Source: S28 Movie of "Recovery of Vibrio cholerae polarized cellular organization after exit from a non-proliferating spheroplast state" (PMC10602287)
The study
The authors turn rod-shaped V. cholerae into non-proliferating, cell-wall-deficient spherical cells (spheroplasts) with L-arabinose, remove the L-arabinose, and film live cells to follow their shape, cell-wall and division proteins, chromosomes and polarity.

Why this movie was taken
HubP is a polar transmembrane protein that, in normal rods, recruits chromosome-partition, chemotaxis and motility factors to the pole. An N16961 derivative (strain EPV453) carries a functional HubP-sfGFP fusion in place of the native hubP gene. Cells were treated with 0.2% L-arabinose for about 7-10 h, washed, and imaged on an M9 minimal medium agarose pad at 30°C; no drug is mentioned. Three panels, not labelled: left, apparently bright-field (a single image reconstructed from a focal stack); middle, green fluorescence (HubP-sfGFP, one focal plane); right, apparently an overlay, with bright-field in blue and HubP in green. One frame every 5 min, 83 frames; no clock or scale bar is visible in the frames seen.

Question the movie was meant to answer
Where in the cell is HubP after L-arabinose removal, and does its position or number of foci change with cell shape over time?

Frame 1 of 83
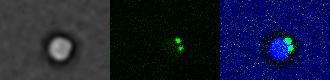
This *Vibrio cholerae* cell has lost its rod shape, and with it the geometric poles that its polarity system normally uses. In a rod, the peptidoglycan wall holds turgor and sets the long axis. HubP, anchored in the inner membrane with a periplasmic LysM domain that binds peptidoglycan and is needed for its polar placement (PMC8789113), sits mainly at the old pole of a newborn rod and builds up slowly at the new one (PMC5353653). There it positions partners such as ParA1, which holds the chromosome 1 origin, and the chemotaxis and flagellar factors. L-arabinose leaves cells wall-deficient, so turgor rounds them up and they stop proliferating. With the sugar now washed away, the cell can in principle rebuild its wall and regain an axis, and the movie asks whether HubP's position and number of foci follow that change in shape.

At the start the cell is round overall but not a perfect sphere: it is about 7% longer than wide, and a blunt corner, its sharpest bend, interrupts one side. HubP-sfGFP is not spread around the envelope but sits in two compact foci straddling that corner, one brighter than the other. HubP clustering therefore does not require a rod-shaped pole, although the site may be a remnant of one that keeps some wall material and curvature. The foci could instead be a single polar cluster that split, or newly formed assemblies; one frame cannot separate these. Because only one focal plane is recorded, further foci above or below it could be missed.

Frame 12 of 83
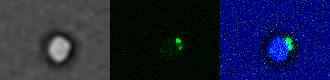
Over these 55 minutes the cell begins to lose its roundness while its HubP clusters keep to the same side. The outline stays nearly round for the first half hour or so, then becomes clearly oval by the current frame: the length grows by about 8% and the width shrinks by about 5%, at nearly constant projected area. This is a change of shape rather than a loss of volume. It could be the first sign of a stiffening wall resisting turgor unevenly, as new peptidoglycan is laid down after L-arabinose removal, but the movie does not show the wall, and a tilt could look similar.

Both HubP-sfGFP foci stay beside the blunt corner, on the flank and shoulder of the oval rather than at its two ends, so HubP has not moved to mark the new axis. The foci do draw closer together: their spacing falls gradually from about 40% of the cell's starting diameter to about a third, and the weaker one is dimmer in the latest frame. They have not merged. Probably each is held locally, by self-association or by peptidoglycan remnants, while the stretch of envelope between them shortens or turns in the focal plane.

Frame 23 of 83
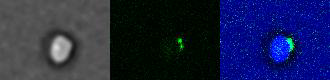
The cell keeps drifting away from a sphere over these 55 minutes. The oval lengthens by a further 8% at constant width, and the blunt corner under HubP, present since the start, persists while the flanks beside it flatten. A wall-less membrane under turgor should round off such a corner, so some envelope material is probably resisting locally, perhaps patchy new or leftover peptidoglycan. On the flank away from HubP, the dark band outside the cell body broadens, which could be the periplasm widening under the outer membrane. The movie labels neither wall nor periplasm.

Both HubP-sfGFP foci stay on that corner, still separate. Their approach has stopped, with the spacing steady at about three quarters of its starting value, so it was a real but limited shift rather than a merger; the weaker focus's brightness simply rises and falls between frames. Because foci and corner have coincided from the first frame, the movie cannot tell whether HubP prefers this curved patch or whether the same wall remnant holds the clusters and shapes the corner. One end of the oval is now about as sharply curved as the HubP corner yet has no focus in this plane, which argues against visible curvature alone.

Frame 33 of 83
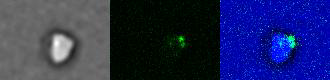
The cell becomes angular over these 50 minutes rather than lengthening into a rod. The HubP corner sharpens, the neighbouring end flattens, the opposite end tapers and the far flank goes straight, giving a rounded triangle by the current frame. Beyond the straight flank the dark band is now broad and has a faint outer edge, as if the outer membrane still followed the old round contour. In other cells of this study, a periplasmic mCherry marker fills just such a one-sided space, with the cytoplasm flat against it. So probably a swollen periplasm shapes this flank, while parts of the envelope elsewhere resist turgor unequally, perhaps because wall material is being rebuilt in patches.

Both HubP-sfGFP foci stay at the same corner as it becomes more pointed. The flattened end now meets the far flank at a second corner, and neither that corner nor the tapered end has a clear focus in this plane, though the tapered end is nearly as sharp. Visible curvature therefore seems insufficient to gather HubP, which favours retention at a pre-existing site. In the current frame the foci blur together and a faint haze appears inside the cell outline, but a single frame cannot separate dispersal from defocus or noise.

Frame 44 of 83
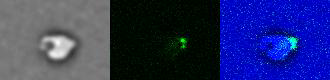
The cell now folds around its own swollen periplasm, on the side opposite HubP. The straight far flank caves in during the first 20 minutes, the notch deepens into a rounded dark pocket, and one of the two lobes beside it lengthens and curls around it by the current frame. Two other cells of this study pass through the same shapes, and there a periplasmic mCherry marker fills the notch and then the pocket while cytoplasmic YGFP is excluded. So the hollow is very probably periplasm being engulfed by the inner membrane and cytoplasm, all still under the outer membrane, and not a dent from outside. That explains how a hollow can deepen against turgor. What drives the lobes around it, perhaps growth of inner membrane and wall, is not shown.

The cell's longest dimension now runs from the HubP corner to the lobes, so HubP occupies one end. It got there because the cell reshaped around it: both HubP-sfGFP foci stayed at the same corner and are resolved again, so the earlier blurring was not a merger. The weak internal haze fluctuates, without clear dispersal. Neither lobe nor the sharply curved notch gains a lasting focus in this plane, further weakening curvature alone as the cue.

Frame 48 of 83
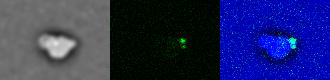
The cell first curls its lobe almost closed around the engulfed periplasm, leaving a rounded dark pocket, then loses that pocket within a single 5-minute step between frames 46 and 47. The lobe is paler just afterwards and has become a blunt knob by the current frame, separated from the body by a shallow indentation. In two other cells of this study the pocket also disappears at this stage, over some 15 to 30 minutes; in one of them the periplasmic mCherry spreads out as a thin layer along the cell edge as the cytoplasm fills the space. Here the same kind of resolution looks more sudden, probably the periplasm slipping out of the pocket, with cytoplasm re-expanding into it. The lobe could also have folded over or fused with the body; without a periplasmic label the bright-field view cannot decide.

Both HubP-sfGFP foci stay separate at the opposite corner throughout, with the weaker one only fluctuating. HubP's anchorage therefore survives a rapid rearrangement elsewhere in the envelope, and the new knob gains no clear focus in this plane.

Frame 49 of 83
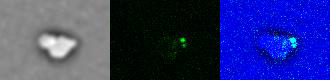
The cell keeps its outline but goes on filling the new knob over these 5 minutes. The knob, the shallow indentation and the pointed HubP corner hold their shape, and the pocket does not reopen, so its loss was not a brief flicker. The knob rises from about three quarters of the main body's brightness to equal it. Because this is measured against the surrounding pad, the lighter bright-field image of this frame does not explain it; probably cytoplasm is still moving into the lobe and thickening it.

Both HubP-sfGFP foci remain separate at the same corner, and the weaker one's slight brightening is within its earlier fluctuations. The faint haze over the cell body is only marginally more evident, and the foci do not dim as they would if the clusters were dissolving. It could be a small unclustered HubP pool in the membrane, or autofluorescence and noise. The knob still has no distinct focus in this plane, so it has not visibly acquired a HubP-marked pole.

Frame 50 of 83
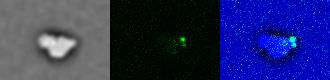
The cell finishes filling its knob over another 5 minutes, while its outline changes little: the indentation beside the knob is slightly deeper and the HubP corner keeps its point. The knob is now as bright as the body or slightly brighter, although the bright-field image has darkened again, so its recovery since the pocket was lost is complete within about 20 minutes and fits a cytoplasm-filled lobe. Turgor is not rounding off the corner or reopening the hollow, so some wall material or another envelope constraint probably holds this shape, but two short intervals cannot show whether the wall is being rebuilt.

HubP-sfGFP remains at the same corner. The weaker focus is dimmer and less distinct from its neighbour, but its distance from it is unchanged and it has faded and recovered before, so this is not evidence of loss or merger. The body haze has not changed measurably, and the knob has no clear focus in this plane.

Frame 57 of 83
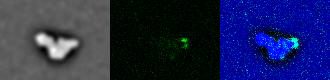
The cell resumes reshaping after its brief pause, pushing outward in three directions instead of settling on one axis. Over these 35 minutes the knob extends and its neck narrows as the indentations on either side deepen, the HubP corner draws out into a tapered arm, and the body between them becomes a blunt third lobe. Turgor alone would round such a shape, so probably envelope growth or wall constraint is now local, with several competing axes. The cell's projected area rises by about 7%, so water loss is unlikely to explain the narrowing, although the movie shows neither the wall nor the volume.

Both HubP-sfGFP foci ride at the tip of the tapered arm and remain distinct. A weak third patch emerges at the edge of the blunt lobe, on the side toward the HubP arm. It is present in the last four frames, well above the empty background, clearest in the first and third of them and fainter now. It could be new HubP assembling at a prospective pole, or a pre-existing cluster entering the focal plane, but is too faint to count as an established focus. The knob, the most pole-like protrusion, still has none in this plane.

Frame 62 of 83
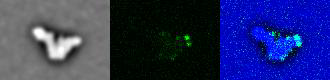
The cell continues growing as a branched form, with each protrusion becoming more arm-like over these 25 minutes. The knob pushes outward on a longer stalk, the HubP arm slims and lengthens slightly, the cleft between them deepens, and the blunt third lobe flattens at its end. The change is gradual, unlike the sudden loss of the pocket, and the projected area rises by nearly a fifth, so the cell is growing rather than shrinking into this shape. Slow elongation of narrow arms fits local wall synthesis, probably by the rod-elongation machinery working along several axes. Giant *E. coli* protoplasts that regain growth can likewise form three or more poles and elongate from each (PMC6463199), but here the wall is unseen.

Both HubP-sfGFP foci stay resolved and travel with the tip of their arm. A third, weaker spot now settles on the arm's shoulder, facing the cleft. It holds its place over the last four frames and brightens to over a third of the main focus, so a new small cluster is likely, or one entering the focal plane. The weak patch on the third lobe fades and returns near its flattened end, and a faint one appears late at the bend of the knob's stalk; neither is yet steady. The knob's tip still lacks a focus in this plane, so an elongating arm can exist without visible HubP.

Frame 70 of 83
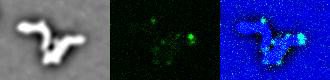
The cell's knob-bearing branch becomes a bent, nearly rod-width filament over these 40 minutes. It also becomes sharply pinched where it joins the third lobe. Elongation at fairly constant width strengthens the case for organised local wall synthesis. The pinch appears within about 20 minutes and persists, while the cleft beside it narrows to a small dark gap. It could be a division constriction separating the branch from the body, but FtsZ and the membranes are unseen, and a thin bridge may remain; bending against the body could look similar.

HubP-sfGFP gathers at a new site on the branch: its outer elbow, where the focus strengthens from a faint spot to its brightest in the current frame. The elbow is not a smooth bend but carries a small pointed spur, and HubP sits at the spur's tip, while the branch's rounded end still lacks a focus. Weaker foci recur at the two corners of the third lobe and on the HubP arm's shoulder, and one appears near the pinch late in the interval. So several small assemblies now mark outward corners, which may be nascent extra poles. The original pair holds its arm tip, with the weaker focus fading. In normal *V. cholerae*, HubP also reaches mid-cell late in division (PMC5353653), but the spot at the pinch is too weak to show that here.

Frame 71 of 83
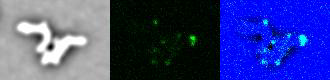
The branch shifts at its pinched junction within these 5 minutes: its base moves outward, and its end now projects beside the third lobe as a blunt stub, leaving a step where the two were nearly in line. Such a quick offset is more than elongation would give, and strengthens the division reading: probably the septum has partly or fully closed and stored bending stress has let the new end slip. The two still touch, so a bridge may remain, and an off-axis kink without division could look similar.

HubP-sfGFP keeps its elbow focus and its bright cluster at the original arm tip. The faint spots at the lobe's two corners, beside the cleft, on the arm's shoulder and near the junction recur in nearly the same places, so they are probably real small assemblies rather than noise. The junction spot would suit HubP at a division site, but it is too weak to confirm this. The branch tip still lacks a focus in this plane.

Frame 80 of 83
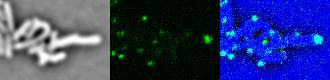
The branched cell now breaks up into rod-width segments, which suggests that it has regained growth and division. For about 30 minutes the branch's free stub lengthens and slides along the third lobe, supporting the septation inferred earlier. Meanwhile the third lobe turns against the HubP arm between frames 76 and 77, and a kinked, constricted joint is left between them. The branch tip meets neighbouring cells by about frame 76 and the branch buckles into a closed loop; by frame 79 a kink and faint gap cross it midway between tip and elbow. In the last 5-minute step everything gives way at once: the branch snaps at that gap so that its pieces lie side by side and the elbow swings about two rod widths toward the neighbours, while the HubP arm straightens and the third lobe parts from it as a short, forked piece. Such snaps suggest that completed septa released stored bending stress, with the neighbours' push probably contributing; contacts or thin bridges may remain.

HubP-sfGFP is inherited unevenly in position as well as amount. The original arm tip keeps the brightest cluster, its pair no longer cleanly resolved, while the elbow spur, the former contact between stub and lobe, and the forked piece's spur keep weaker foci. Several ends created by the breaks lack a clear focus in this plane. That fits normal rods, where a new pole gains HubP only gradually (PMC5353653). Foci beside the branch tip cannot be separated from those of its neighbours.

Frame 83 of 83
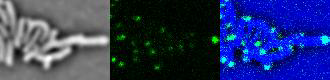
The former branch now separates further into short, near-parallel rods, so recovery is producing divided cells as well as elongated arms. Between frames 81 and 82 the tip segment beside the neighbouring cells snaps from oblique to upright, the open loop collapses, and the stub swings from a shallow to a steep angle and now lies apart from the arch as a rod of its own. The next 5 minutes bring little change. These sudden swings fit completed septa releasing bent segments, with crowding probably helping. Meanwhile the original arm and forked piece lengthen, the latter keeping its fork: growth and division continue without full shape correction.

HubP-sfGFP at the elbow stays on its spur, which is now one end of the arch-shaped piece and lies beside the upper end of the tip segment. The spur carried HubP before the branch broke, and the break opened about two rod widths away, so HubP marked an existing corner that became an end rather than the future division site. Likewise the fork's spur, once a corner of the third lobe, keeps its focus. Weak foci also appear near several segment ends and at the forked piece's extending end, so ends lacking HubP earlier may be acquiring it late, as new poles do in normal rods (PMC5353653), or entering focus. The brightest cluster still marks the original arm tip. Overall, HubP persists at its starting site while foci multiply as shape and division recover.

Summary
HubP is an inner-membrane organiser that marks the poles of normal *V. cholerae* rods. Here a wall-deficient, nearly round cell regained rod-width growth and division while keeping its original HubP site. At 0 min two adjacent HubP-sfGFP foci already straddled a blunt corner, the sharpest bend of the outline; they drew somewhat closer over the first hour or so but did not merge. The cell became oval by about 55 min and angular by 160 min, with the HubP corner sharpening. The opposite side then folded around a dark pocket, very probably swollen periplasm, as seen with a periplasmic marker in other cells of this study. The pocket vanished between 225 and 230 min, leaving a knob that filled over the next 15 to 20 min. From about 250 to 345 min the knob became a bent branch and the HubP corner an arm, while the cell's area grew; this fits locally rebuilt wall, although the wall was not imaged. Small additional foci appeared from about 265 min. Between about 325 and 410 min the branched cell pinched and snapped into rod-width segments, probably through septation. The brightest cluster stayed at the original arm tip.

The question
The movie answers this partly. For position, the answer is fairly clear in this one cell: HubP is clustered at one envelope site while the cell is nearly round (frame 1), stays there as the corner sharpens (33, 50), and ends at an arm tip (70, 83). The site became a pole as the cell reshaped around it. Visible foci stayed at two through early deformation, then rose: weak patches from frame 54, a steady weak third on the arm's shoulder from about 59–62, the elbow spur by 70, and several across the progeny by 83. Most new foci lay at outward corners and spurs, some of which became ends of the separated pieces. The increase accompanied branching and division, but cause is unproven. A single focal plane, weak signals and neighbouring cells prevent exact counts, and one cell cannot show how general this is.

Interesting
1. A protrusion elongated without visible HubP at its tip (frames 50–70), so HubP accumulation may not be needed to start an arm. Cells of a *hubP* deletion strain in the same study also hollow, branch and elongate arms, which supports this. Confidence is moderate to high for HubP being dispensable, moderate for this tip, because out-of-focus foci could be missed. Test with z-stacks and a fluorescent D-amino acid wall label.

2. HubP gathered at corners: the starting corner, the branch's elbow spur (frame 70) and the third lobe's corners (70–75). The branch later broke about two rod widths from the elbow focus (79–80), so HubP marked an existing corner that became an end rather than the break site. Sharp bends without HubP (23, 33, 44) show that curvature alone is not enough; local wall material could be the shared cue, since HubP's periplasmic LysM domain binds peptidoglycan. Confidence is moderate. Test by imaging HubP with a wall label, FtsZ and a membrane dye, and with a LysM mutant.

3. The pocket vanished within 5 min (frames 46–47), faster than the 15 to 30 min in two cells with a periplasmic marker. It was probably engulfed periplasm slipping out as cytoplasm filled the space, or lobe folding or fusion. I am confident of the event, less of the mechanism. Test with faster imaging of a periplasmic fluorescent protein, inner- and outer-membrane markers and osmotic shifts.

